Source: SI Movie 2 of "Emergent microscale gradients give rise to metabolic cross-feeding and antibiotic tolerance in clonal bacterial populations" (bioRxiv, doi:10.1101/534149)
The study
The authors grow clonal, densely packed E. coli (MG1655) in chambers 0.76 µm high, which hold the cells in a monolayer. Each chamber is closed on three sides and opens on one side into a flow channel with continuous medium. They ask how spatial structure affects growth, gene expression and the response to antibiotics, using chambers 30 or 60 µm deep.

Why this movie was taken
It shows a shallow chamber (30 µm deep, 40 µm wide) through an antibiotic treatment. Medium: 800 µM glucose, then three hours of 50 µg/ml streptomycin in 800 µM glucose, then 10 mM glucose without streptomycin. The strain is presumably wild type carrying an acs-gfp/ptsG-rfp reporter plasmid; no fluorescence is visible in the frames supplied. Single phase-contrast panel, 37 °C, imaged every 6 min. Time and medium are printed top left (2 h to 13 h in the frames supplied). The opening appears to be at the bottom; the paper calls the bright band near the opening an imaging artefact. The authors added an arrow to mark a cell. No scale bar is visible.

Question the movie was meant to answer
How do cells in a shallow chamber behave before, during and after the streptomycin pulse?

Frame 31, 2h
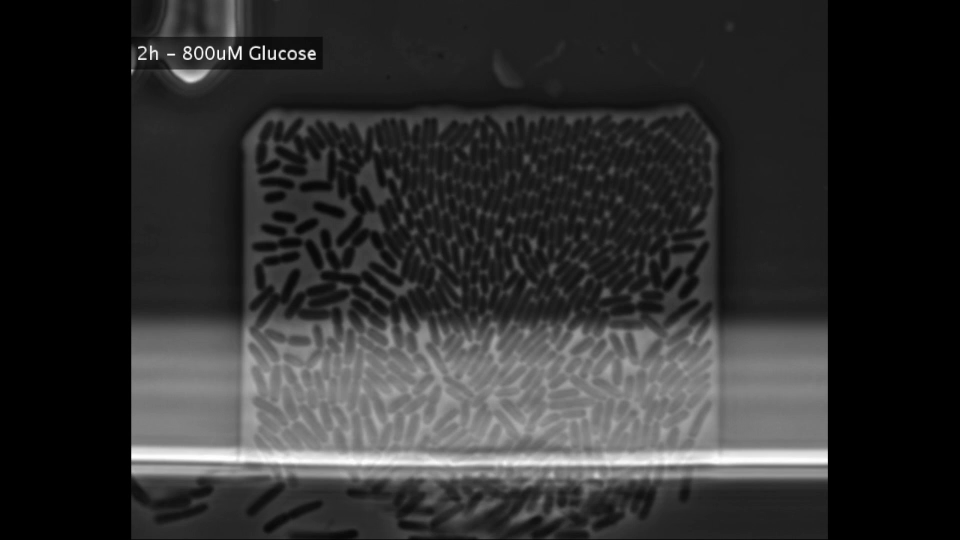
This is a clonal E. coli population living as a crowded monolayer that feeds itself through one open side. Glucose diffuses in from the flow channel and cells take it up along the way, so those near the opening should get the most. Cells deeper in should get less glucose, along with acetate excreted by their neighbours; the reporter pair presumably distinguishes these states (ptsG for glucose uptake, acs for acetate use). Growth and division push surplus cells out into the channel, where flow removes them.

The state now fits such a gradient. Cells at the closed end, especially in the tightly packed centre and right, are short and slim, while many near the opening and in the channel are longer. In E. coli, slower growth generally gives smaller cells, so the inner cells are probably nutrient-limited, though one frame cannot show growth rate. Depth is not the whole story: a loosely filled pocket along the left wall holds plumper rods at the same depth as the small ones. Paired rods suggest recent divisions, and no cells look lysed or filamentous.

Streptomycin will next test this structure. It binds the 30S ribosomal subunit and causes mistranslation, and its uptake depends on membrane potential, so slow-growing inner cells may respond differently from those near the opening.

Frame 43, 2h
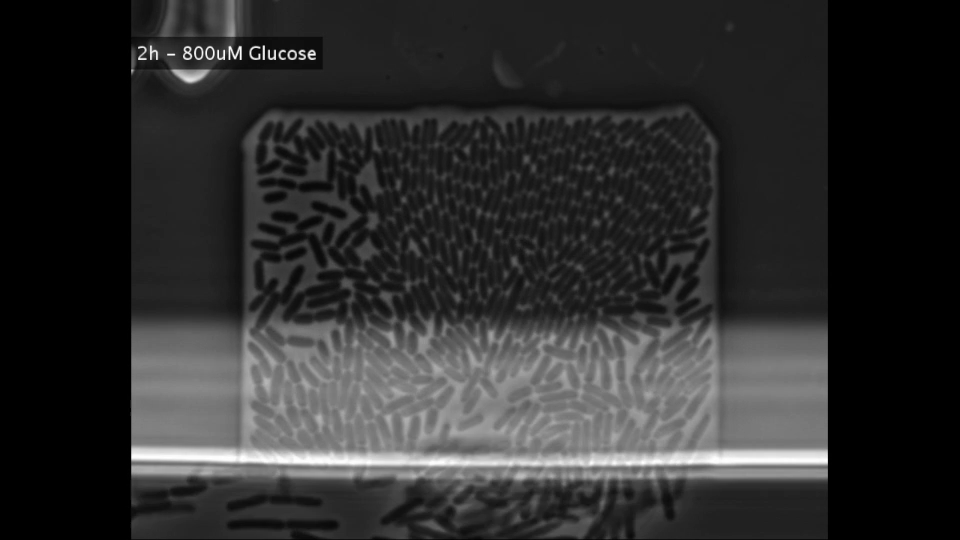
The population is renewing itself mainly from its front, as expected if glucose is used up before it reaches the back. Cells against the closed end keep nearly the same neighbours and orientations throughout, whereas those toward the opening turn, shift and rearrange. This supports little growth at the back, because growing cells there would push their neighbours outward. The plumper rods in the upper left pocket also mostly hold their places, so their size alone does not show that they are growing faster.

Release into the channel is uneven. Cells near the mouth reshuffle gradually, then between the last two sampled moments a group in the middle disappears, leaving a loose gap just inside the opening. Flow probably pulled out a cluster already pushed forward by growth, although its exit was not followed. Lysis is less likely, since the cells bordering the gap look intact and streptomycin has not been added. Growing neighbours would be expected to refill the gap.

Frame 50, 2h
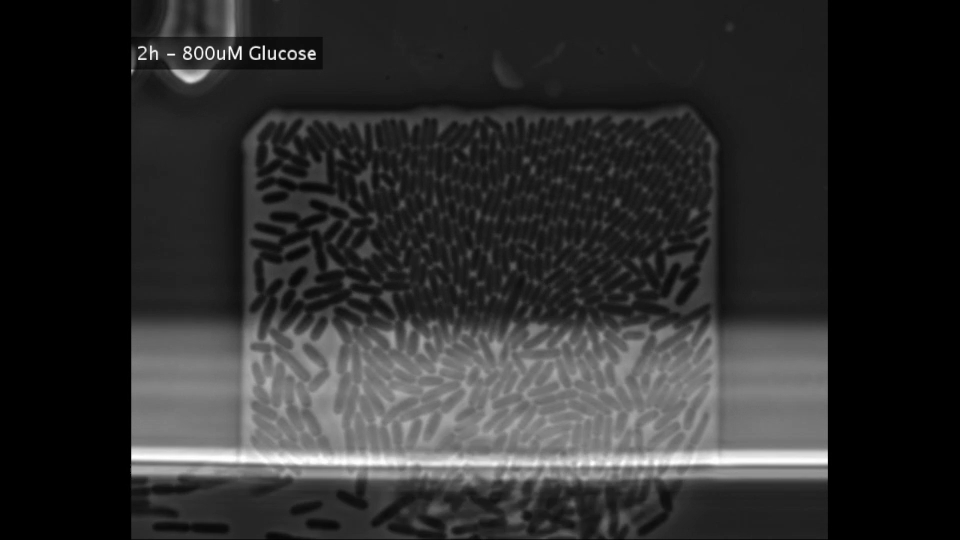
The front of the population is both refilling and losing cells, so the chamber stays crowded without every part of it being full. The central gap just inside the opening persists at first, then fills with intact rods in one step of at most about six minutes. That is too fast for division alone. Cells from behind and beside the gap, probably under pressure built up by earlier growth, must have slid or turned into the space, though their individual paths cannot be followed.

Before the centre fills, the cells left of it separate and a lengthwise gap opens, with no lysed cells visible. Cells from that file probably slipped into the channel. The small opening at the edge of the plump-celled pocket also closes as its neighbours shift, so that pocket is less fixed than I suggested.

The interior has also begun to expand. The outermost row at the closed end still holds its place, but the slim rods in front of it, motionless until now, start to slide toward the opening and into the left pocket, and the deep half gains area at roughly 0.13 per hour, which would be a doubling time of about five hours. This begins as the front loosens, so extra glucose may be reaching deeper cells, although release of jammed cells could contribute. This is the population's behaviour before streptomycin arrives.

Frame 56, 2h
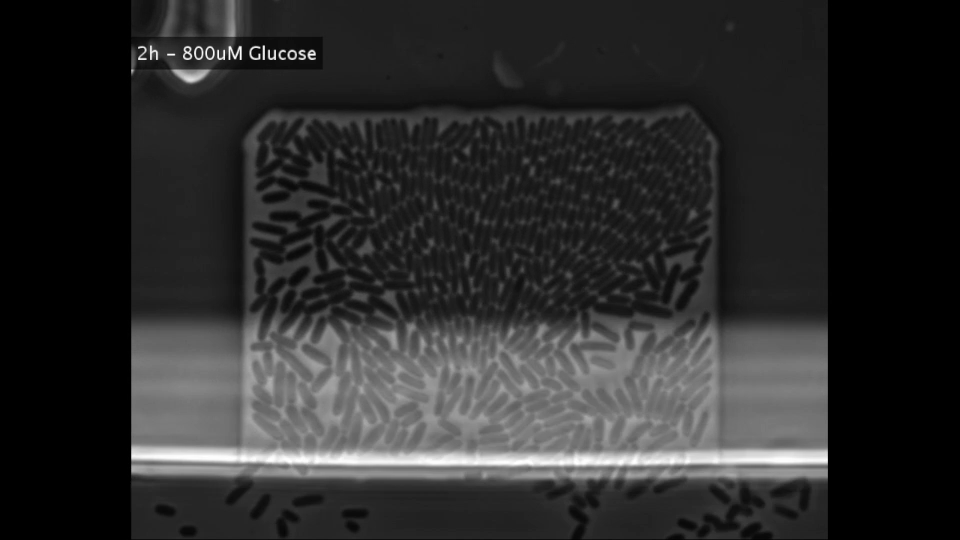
The population first pushes forward, then abruptly loses much of the crowd that had built up outside its opening. Early on, front cells press closer together around the central space, while expelled cells remain heaped in the channel. In the last sampled step most of that heap is gone, and pockets open among the front cells, the largest right of centre. Flow probably dragged the clump away and took neighbouring cells with it. The cells bordering the pockets look intact, so mass lysis is unlikely, and the label still shows glucose without streptomycin.

The loss also loosens cells further in. Slim rods in the middle of the chamber line up toward the opening, probably sliding into the freed space, while cells at the closed end barely move. Front cells may therefore be replaced partly from deeper layers, as well as by their own division. With fewer cells consuming glucose at the mouth, more should briefly reach the interior, though no growth response is visible yet.

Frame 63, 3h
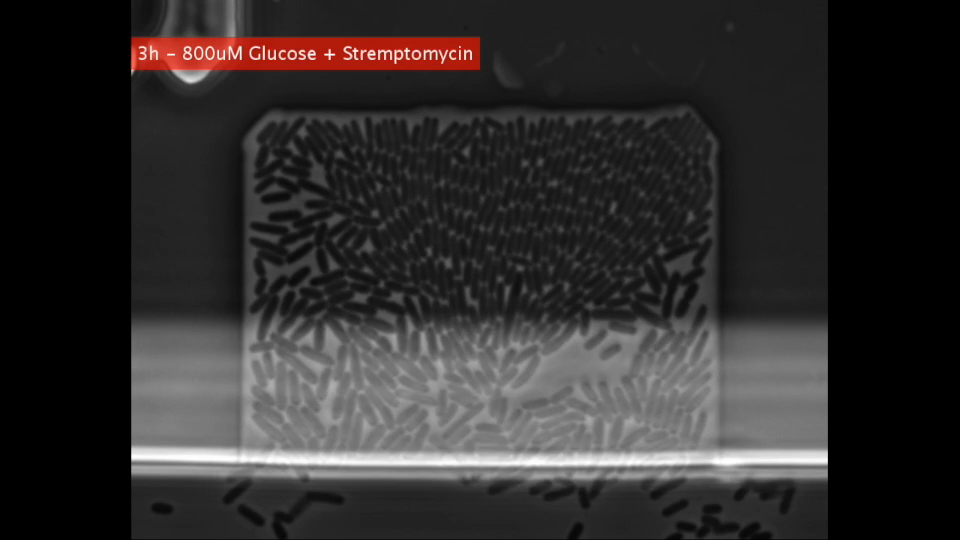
Streptomycin enters just after another mechanical loss of cells, so the new gap should not be read as killing. While the label still shows glucose alone, the pocket right of centre widens into a diagonal clearing that reaches the mouth. Its bordering cells remain intact, so a cluster probably slid out into the flow. By the time the label changes, neighbouring rods have closed the clearing's mouth end, leaving an enclosed gap behind them. As before, this is rearrangement, too quick for division alone.

Further in, slim rods bordering the plump-celled pocket on the left tilt and narrow its space, while the row along the closed end barely moves.

A molecule as small as streptomycin should diffuse across 30 µm in seconds, so depth alone gives inner cells little shelter. Any protection would more likely come from slow growth and weaker uptake. No filamentation, lysis or growth arrest is visible yet, which is expected: mistranslated proteins need time to accumulate.

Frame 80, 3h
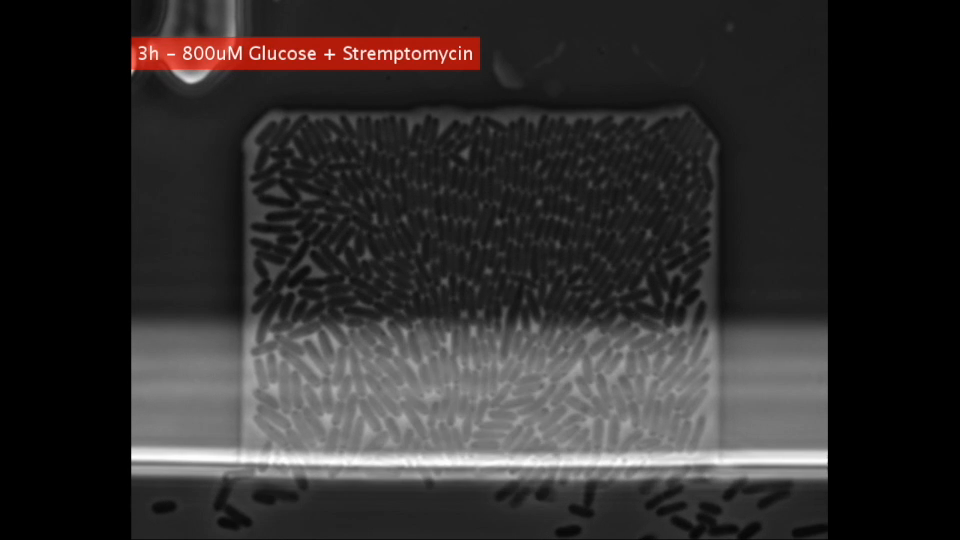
The population is still expanding under streptomycin, and its interior is now growing faster than it did before the drug. The slim rods behind mid-depth slide together toward the opening, faster the nearer they lie to it, up to about 0.4 µm every six minutes. The deep half gains area at about 0.2 per hour, equivalent to a doubling time of some three hours. Its rods also lie in wider-spaced rows than before, so cells are lengthening and not merely uncrowding.

At the front, the enclosed space right of centre closes step by step, not in one jump: rods on its left flank fan into it and turn crosswise, while the two isolated rods inside rotate upright and are hemmed in. The looser spaces along the left wall and near the right wall shrink as well, with no matching gap opening elsewhere.

Ongoing growth fits streptomycin's slow onset. In other E. coli work, drug enters first in an early phase that even tolerant cells show, and a second phase, seen only in sensitive cells, is linked to killing (PMC7406350). The medium switch may also take time to reach the cells. Intact rods throughout, and nearly fixed neighbours in the last row against the closed end, give no sign yet of killing.

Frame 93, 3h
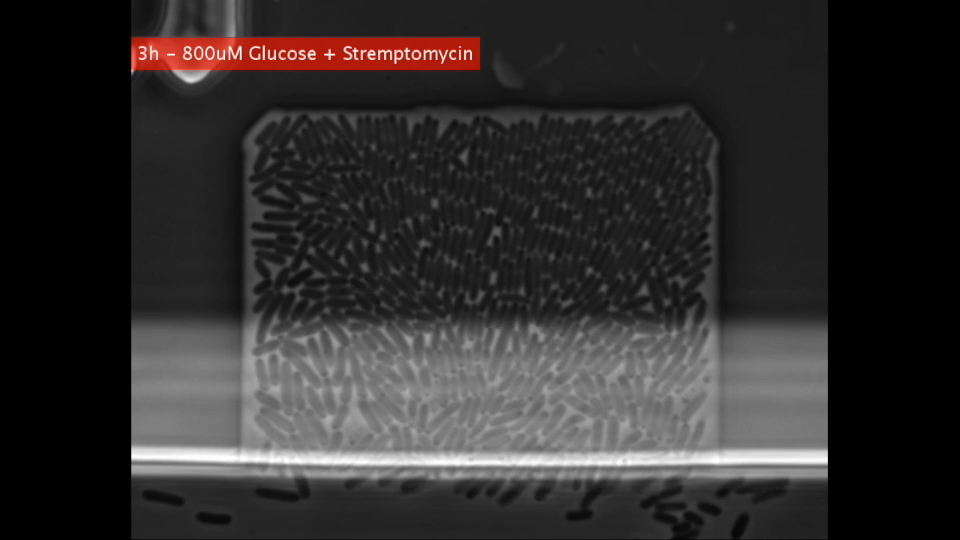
The population is still growing in its interior while its front sheds cells unevenly under streptomycin. Rods behind mid-depth keep advancing toward the opening at every step, and the deep half still gains about a fifth of its area per hour, much as in the interval before. Their rows keep spreading apart as the rods lengthen. Protein synthesis must therefore still be sufficient for elongation up to about fifty minutes into the pulse.

The front moves less regularly: it slows, then in a later step the central files lurch outward. More cells protrude into the channel, a gap opens just inside the mouth on the left, and the crosswise cluster near the mouth rearranges. Drag by the flow or release of stored crowding probably adds to the push from behind there. Small pockets appear among the slim rods at mid-depth, where the files have slid forward faster than growth behind them fills the space.

The last row at the closed end largely keeps its neighbours. Cells bordering the pockets look intact, with no clear filamentation or lysis, though streptomycin can stop growth or kill without changing cell shape.

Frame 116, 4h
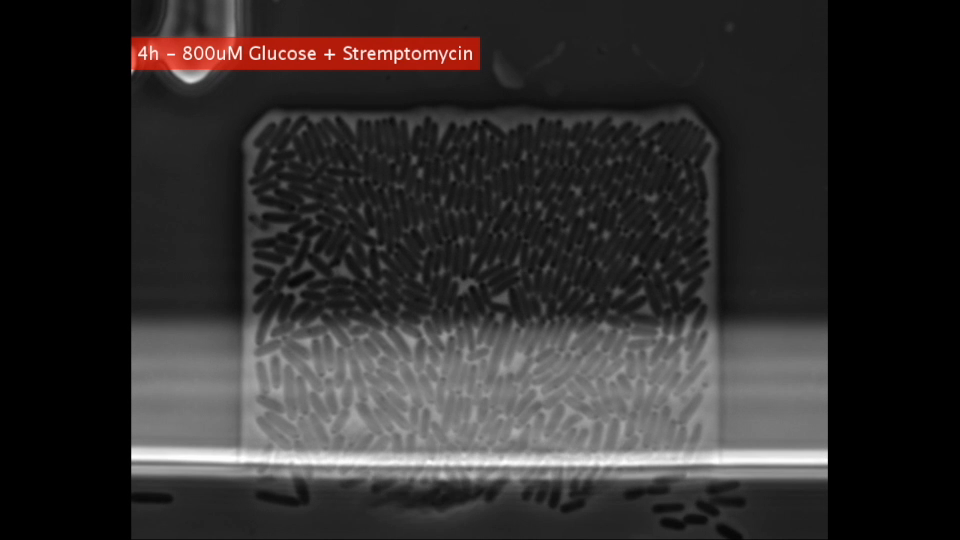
Growth is now fading under streptomycin: the deep half gains area about half as fast as in the previous hour, and the rods' advance toward the opening slows steadily. Early in the interval, files from mid-depth slide toward the opening in one jump, opening pockets behind and among them, and more cells bulge into the channel as a blurred, probably out-of-plane heap. Rods around the pockets then turn and fan, but the spaces shift and change shape without filling. Rods left of centre at the mouth keep nearly the same neighbours, and their open pocket persists, as does the triangular one near the right wall. This is what slowing elongation looks like as mistranslation and ribosome block build up.

Many interior rods now show a small dark spot near one end, which was rare when the drug arrived. Streptomycin makes E. coli mistranslate, and the damaged proteins gather in aggregates, which build up at old poles (PMC6147132), so these may be such aggregates.

Most cells remain intact and unfilamented, but one is lost. At the left wall a long dense rod disappears between consecutive images, leaving two small, paler bodies while its neighbours settle into the space. This looks like the collapse of a single cell, though a rod slipping out of the monolayer could look similar.

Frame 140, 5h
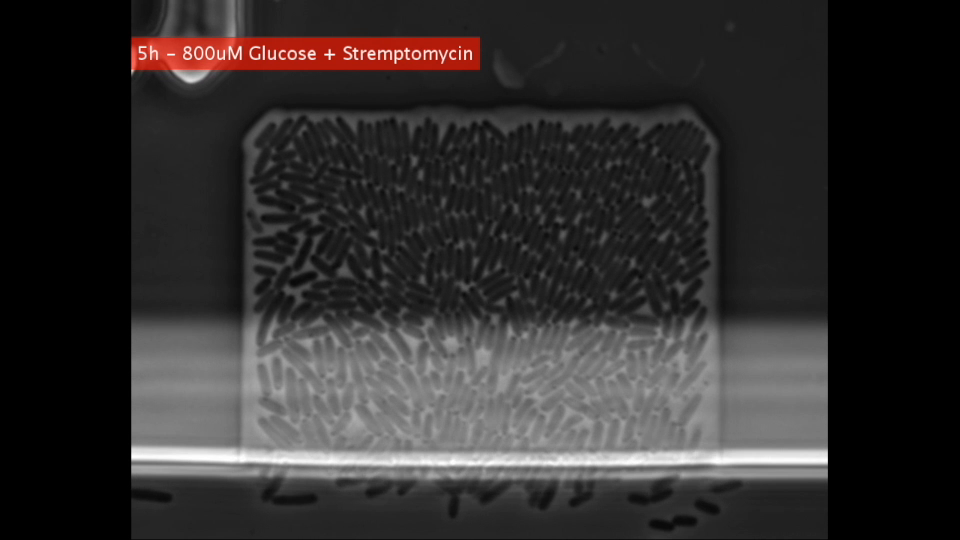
The population now appears close to stalling, as expected once streptomycin-blocked ribosomes can no longer support elongation. Early in the interval the channel clears the blurred heap outside the mouth, leaving individual rods protruding, and no new heap builds up in its place. Around the same time the central files shift: rods close the triangular pocket at mid-depth and narrow the one beside it, while two new pockets open among cells closer to the mouth. The files ahead seem to have slid out faster than those behind could follow, so free space has mainly been moved around, not filled by growth.

In the later part most cells keep their places, and the new pockets persist. The older gaps at the mouth and near the right wall also remain, in contrast to the rapid refilling before treatment. Residual slow growth or jamming cannot be excluded. Cells at the closed end were already nearly still, so their immobility says little about the drug. Most cells remain intact, so any killing is not coming through widespread lysis.

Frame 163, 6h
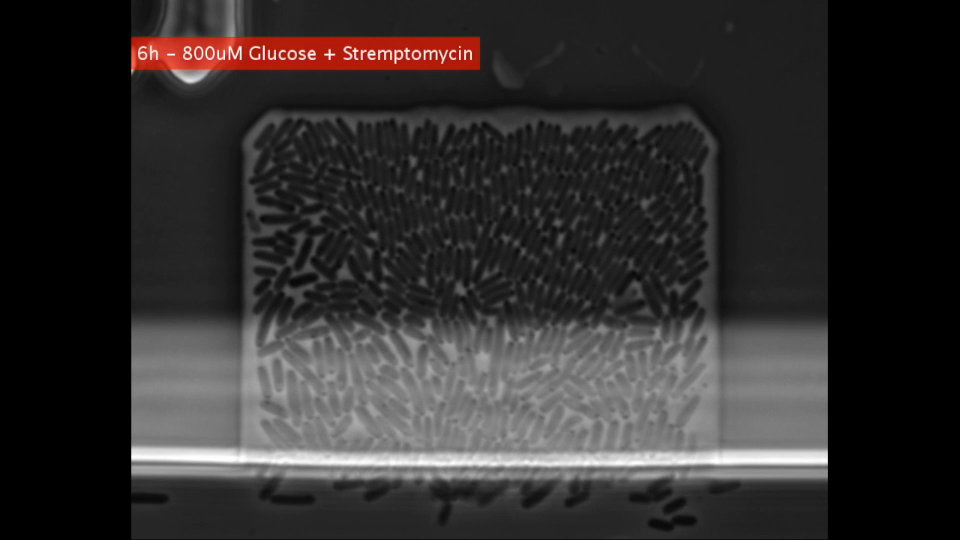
The population has essentially stopped growing by the end of the streptomycin pulse. For most of the interval, rods around the central pockets keep their neighbours, lengths and orientations, and those pockets stay open, as do the older ones near the mouth and the right wall. No new heap forms in the channel, where the few exposed rods only shift or tilt, probably with the flow. Before treatment, pressure from growing neighbours often closed such spaces quickly, so this long persistence strengthens the case for arrested elongation over a brief jam.

Late on, a small rearrangement at mid-depth toward the right wall opens a new gap as rods there separate. Its bordering cells look intact and nothing grows into it, so slippage of loosely held cells is more likely than lysis.

Streptomycin is bactericidal in E. coli, but killed cells can remain as intact rods. Dead and merely arrested cells therefore cannot be told apart here; regrowth after the drug is removed will be the test.

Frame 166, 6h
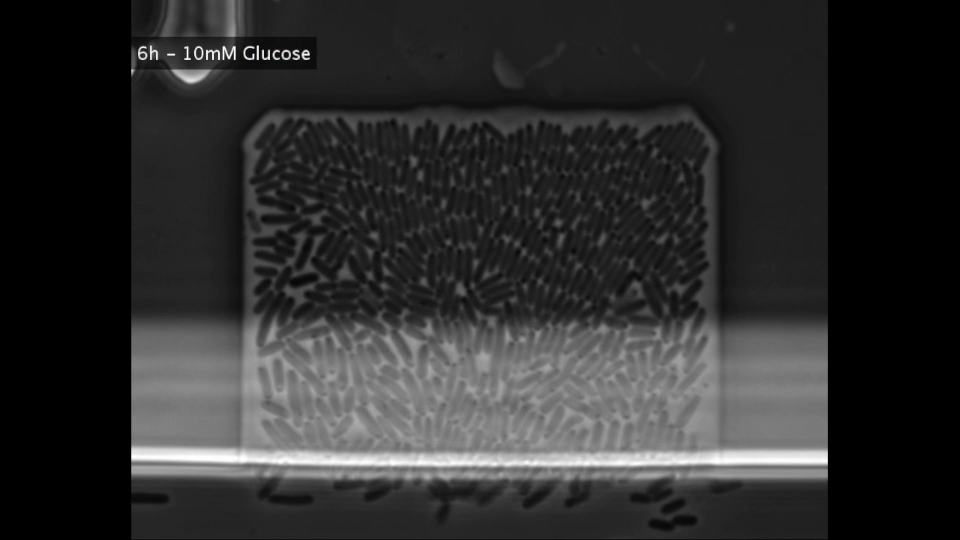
The population is arrested as streptomycin is withdrawn: across the single six-minute step in which the medium changes, the rods keep their lengths, neighbours and orientations, and the pockets stay open. Only exposed cells in the channel tilt slightly, probably with the flow. So short a step adds little by itself, but it continues the stillness of the last hour of the pulse, and it cannot separate dead cells from arrested ones.

The medium now changes in two ways. Free drug should diffuse out of so shallow a chamber quickly, but streptomycin already inside cells is probably largely retained, so damaged cells would not recover at once. Glucose rises 12.5-fold while most cells are probably consuming little, so it should reach the closed end. Any inner cells that survived through slow growth and weak drug uptake would then no longer be starved.

The pale body at the left wall, where a dense rod collapsed during the pulse, is unchanged, as the empty remains of a dead cell would be.

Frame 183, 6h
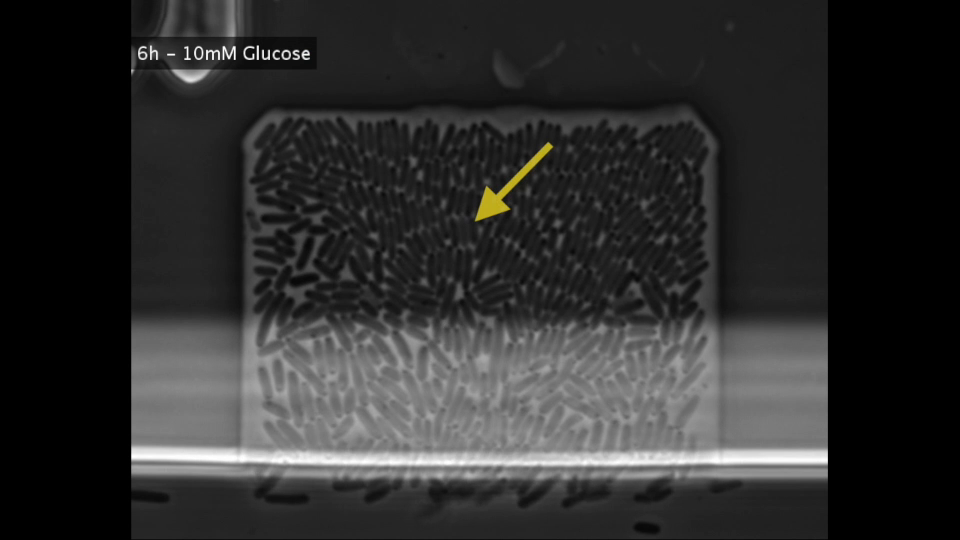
The population remains arrested after the switch to drug-free medium with 10 mM glucose, so removing streptomycin and raising glucose bring no quick restart. Rods through the chamber keep their lengths and nearly all their neighbours, and the main pockets stay open. The few small shifts among rods near the mouth look like settling, since no cell visibly lengthens or divides. A loose group in the channel loses members step by step, which is removal by flow. The delay fits drug already held inside cells and a protein-synthesis machinery that is damaged or needs rebuilding, but dead cells would look the same.

The authors now mark a spot among the slim rods, about two thirds of the way from the opening to the closed end. The cells there look no different from their neighbours. One may be a survivor, probably spared by slow growth and weak drug uptake; such a cell need not be a resistant mutant, since the drug has been withdrawn. Only later elongation and division can show this.

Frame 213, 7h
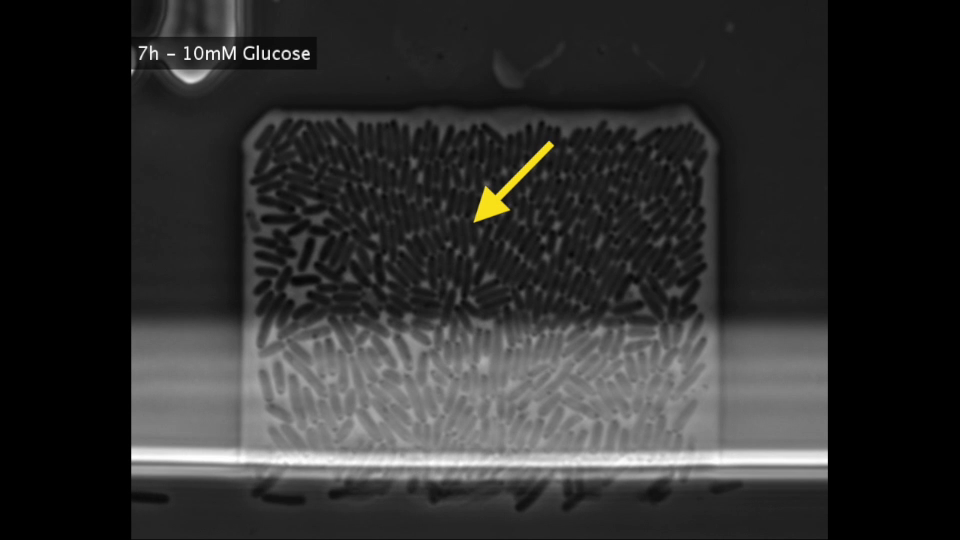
One cell has restarted growth: the slim rod at the arrow begins to elongate while the rest of the chamber stays arrested. Its rear pole stays put against the row behind, while its front pole advances and parts the rods ahead. The cell goes from about 2.5 to 3.1 µm, with most of the gain in the second half, so elongation resumes at about 7h, some fifty minutes after the drug was withdrawn. Slender spaces open on either side of its front end as it pushes out of its row, and the pocket between it and the mouth narrows. A fixed rear and an advancing front show growth, not sliding.

The delay fits a cell that must first dilute or lose drug and rebuild working ribosomes before it can make wall and membrane again. Its immediate row-mates, with the same depth and glucose, do not lengthen. Position alone therefore does not explain why this cell recovers.

The plump rods along the left wall barely move, and their spaces stay open, as does the triangular gap near the right wall. At the mouth, the exposed cells only rearrange slightly. Most cells probably still hold streptomycin and damaged proteins, or are dead, so abundant glucose alone has not restarted them.

